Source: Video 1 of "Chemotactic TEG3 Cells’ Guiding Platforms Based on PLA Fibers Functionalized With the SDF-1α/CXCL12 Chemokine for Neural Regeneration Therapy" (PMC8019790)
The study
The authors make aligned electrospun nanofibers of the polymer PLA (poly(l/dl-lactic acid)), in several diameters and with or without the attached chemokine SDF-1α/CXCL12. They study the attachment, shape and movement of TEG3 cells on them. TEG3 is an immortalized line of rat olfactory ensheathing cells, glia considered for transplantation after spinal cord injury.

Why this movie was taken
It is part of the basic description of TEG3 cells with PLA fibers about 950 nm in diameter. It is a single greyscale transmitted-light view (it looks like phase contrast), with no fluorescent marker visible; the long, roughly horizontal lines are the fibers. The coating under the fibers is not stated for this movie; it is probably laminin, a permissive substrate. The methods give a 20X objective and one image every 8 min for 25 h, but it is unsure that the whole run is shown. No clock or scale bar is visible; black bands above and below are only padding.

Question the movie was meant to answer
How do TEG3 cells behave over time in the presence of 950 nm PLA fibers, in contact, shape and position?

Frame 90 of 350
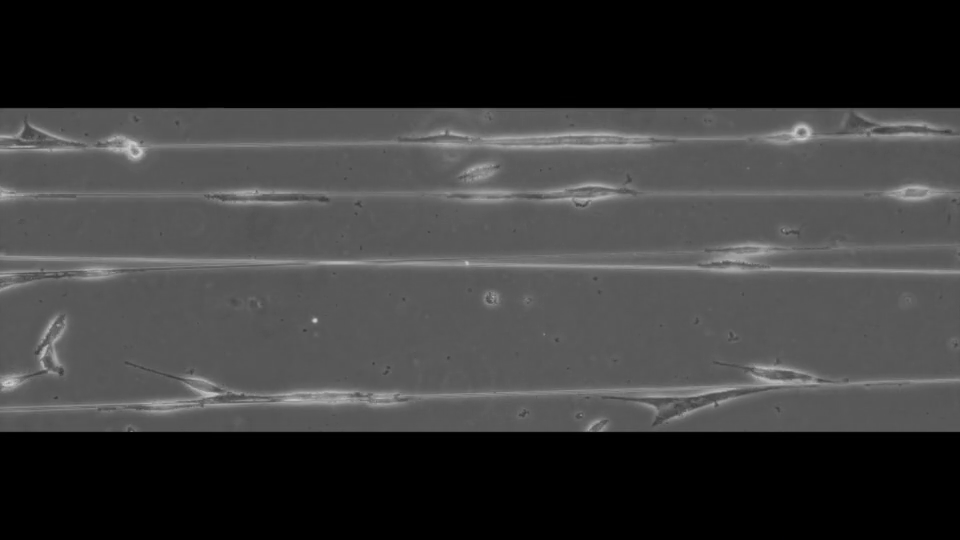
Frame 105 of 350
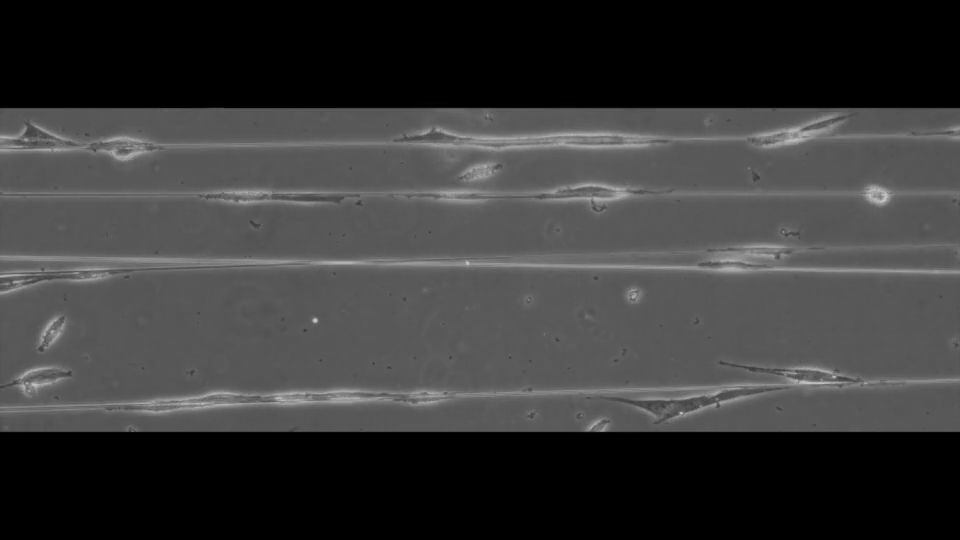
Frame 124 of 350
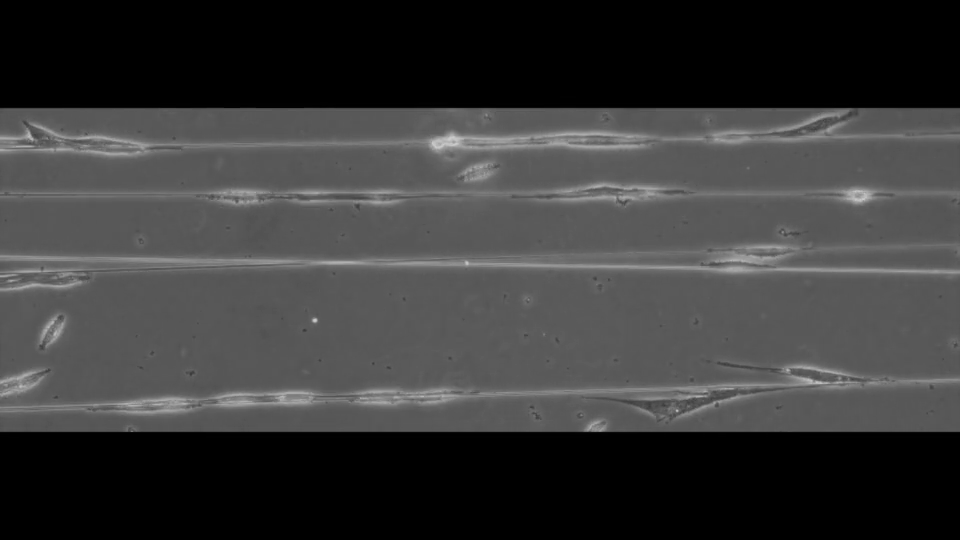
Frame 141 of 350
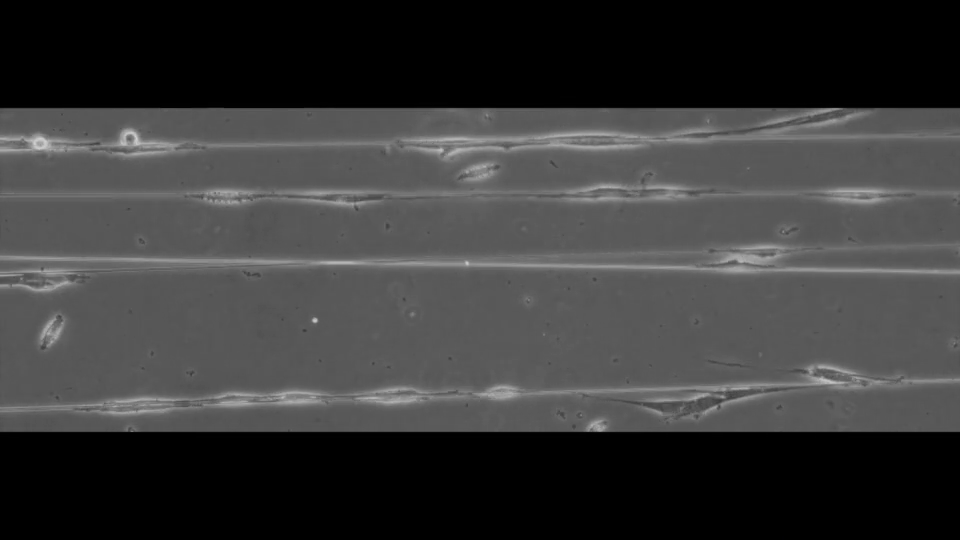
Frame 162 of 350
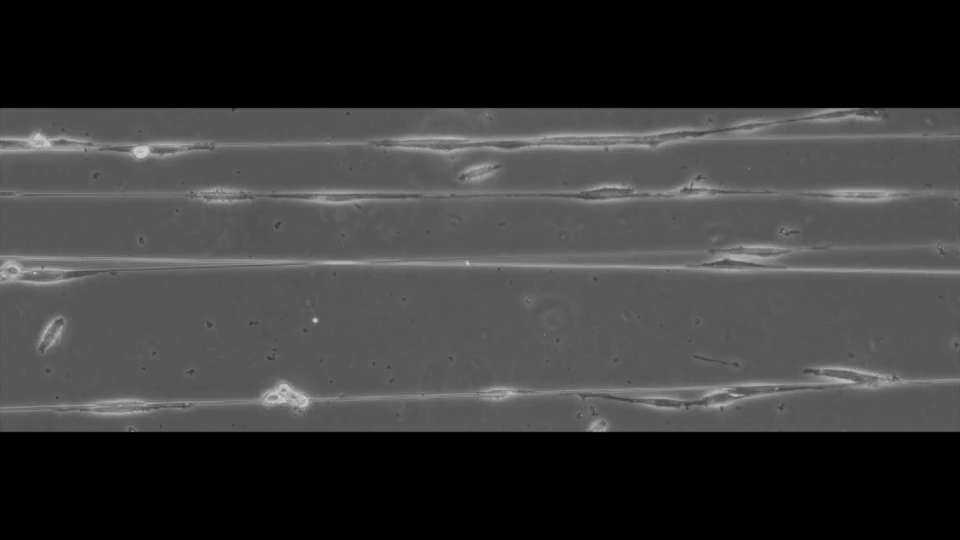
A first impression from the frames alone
The hook-shaped tag switches sides of the fiber and back, so the cell or its surface may turn around the fiber. Seen: the tag lies on one side of the fiber up to about 130, stands on the opposite side from 140 to 162, and is back on the first side by 181, where it stays. Over the same period it moves along the fiber by more than a cell length, then slips partly back after about 250. The notes report the travel but not the switch. Inference: if the tag is fixed to the cell, the cell rolled or spiralled around a fiber far thinner than itself. If it is only held by the surface, the cortex carried it over the cell. A protrusion replaced on the other side is also possible. Circumferential movement is invisible in a flat projection, so a tag of this kind is a rare readout.

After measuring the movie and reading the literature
Hooked tag on a cell flips fiber sides
In one movie, a small hook riding on one glial cell swings to the other side of a thin fiber and back once, with a weaker earlier swing, but whether the cell turned around the fiber or a stuck scrap of debris simply flopped over could not be decided.

A cell on a thin fiber could turn around it unseen, because a flat image hides that motion. The tests that would settle it, depth imaging and several fixed marks on the cell, cannot be run here. What follows is one tag in one movie.

The switch is real. The file contains 147 distinct images and drift is about 2 px. Dark pixels beyond the halo put the hook below in 14 of 15 images at frames 90-124, above in 13 of 14 at 131-162, and below in 70 of 71 from 181 to the end. At 126-129 and 165-179 it shows on neither side and lies over the cell. A stricter threshold keeps 9 of 14, 6 of 15 and 31 of 71, with no reversal between 90 and 179. A probable earlier excursion at 50-62 is visible by eye but not detected by the count.

It is probably one object. Mirroring the hook across the fiber gives the best mean match, 0.52 against 0.41-0.45 for other orientations, and is best for 35 of 40 below images but only 5 of 9 above images. It travels about 190 px with cells, so it is not an end of the stationary fiber.

Whether the cell turned remains untested. For a passive flap, the return goes back and forth before settling, and the hook also rocks early in the movie. Loose debris in Video 2 drifts and turns freely, though that is only an analogy. Against a simple flap, the visible stem ends near row 189 when above and row 195 when below, so its foot may move across a cell about 9 px wide. The halo center also shifts by 1-2 px toward the hook side. This shift is gradual and within the ordinary variation along the fiber, and the halo edges are stable. The outline has no positive control, so it neither proves nor excludes turning. A push by a parting neighbor is also possible. I put a flapping scrap at about 50% and turning of cortex or cell at 28%.

Neither of two other movies shows a second case, but neither has a comparable tag. The passages read, all four figures and both supplementary figures do not report it. The nearest paper opened, PMC10497540, already shows leading edges coiling on suspended fibers in 3D, and transport of surface-bound beads is known. What would be new is a cell body turning back and forth, which one hook cannot establish. Several small beads on one cell, imaged in 3D, would tell: all shift together only if the cell turns.

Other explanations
Local cortex or a twisting process carries the foot around the cell, about 18%. For: the difference in where the stem disappears, rows 189 and 195. Against: the back-and-forth return; the halo hides the stem between those rows.
Whole cell rolls about the fiber, about 10%. For: mirror symmetry, slow dwell, halo-center shift of 1-2 px. Against: upper and lower halo edges stay at rows 187-190 and 195-198. The shift is gradual, continues to 205 with the hook already below, is no larger than the change over time at several fixed columns along this fiber (SD 0.5-2 px), and may include the hook's own halo. The outline test has no positive control and would miss the turning of a round cell.
Push by a neighbor, about 10%. For: the switch at 124-131 comes as two overlapping cells start to part; the earlier probable excursion follows activity of a rounding neighbor. Against: no such contact seen on the return.
Protrusion lost and replaced on the other side, about 7%. For: mirroring is best in only 5 of 9 above images. Against: tag seen over the cell between sides.
Loose end of the main fiber, about 2%. Against: it travels about 190 px.
Something else, about 3%. Splice or drift as the cause is excluded by checks.

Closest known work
PMC10497540, passages opened, the nearest: ruffles and leading edges coil around suspended fibers in both directions, a near-full turn in about 350 s, in 3D light-sheet; also a Schwann cell process spiralling on an axon. Same: circumferential motion on thin fibers. Differs: leading edges in 3D; here a tag on a cell body in one plane, tens of minutes. Left as new: only a possible back-and-forth turn of the cell body or its cortex, unproven.
PMC5299216, passages opened: a bead on the lamellipodial surface is carried rearward by actin flow. Same: a surface object is transported by a cell. Differs: flat lamellipodium, controlled bead, no fiber.
PMC12582641, abstract opening only: cell-body rotation in crawling keratocytes, no fiber.
PMC9982589, abstract opening only: migration on single suspended fibers; no tag readout in the abstract.

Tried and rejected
Withdrawn from my first version: that the stem meets the cell near the fiber axis on both sides (the visible stem ends at different rows); that the outline is unchanged (edges stable, center moves 1-2 px); that the Video 2 rod is a tethered scrap (it drifts in freely at 56-60); that the mirror match equals the match within one side (weaker on the larger set).
Failed or weak measurements: deep-threshold labeling of the hook; local fiber-row estimates; rod segmentation, 87 of 303 frames; reach detector, blank in many images.
Splicing and drift tested and rejected as causes. No scale bar, so sizes stay in pixels. Six searches returned no tag-based readout of cell-body turning on fibers.

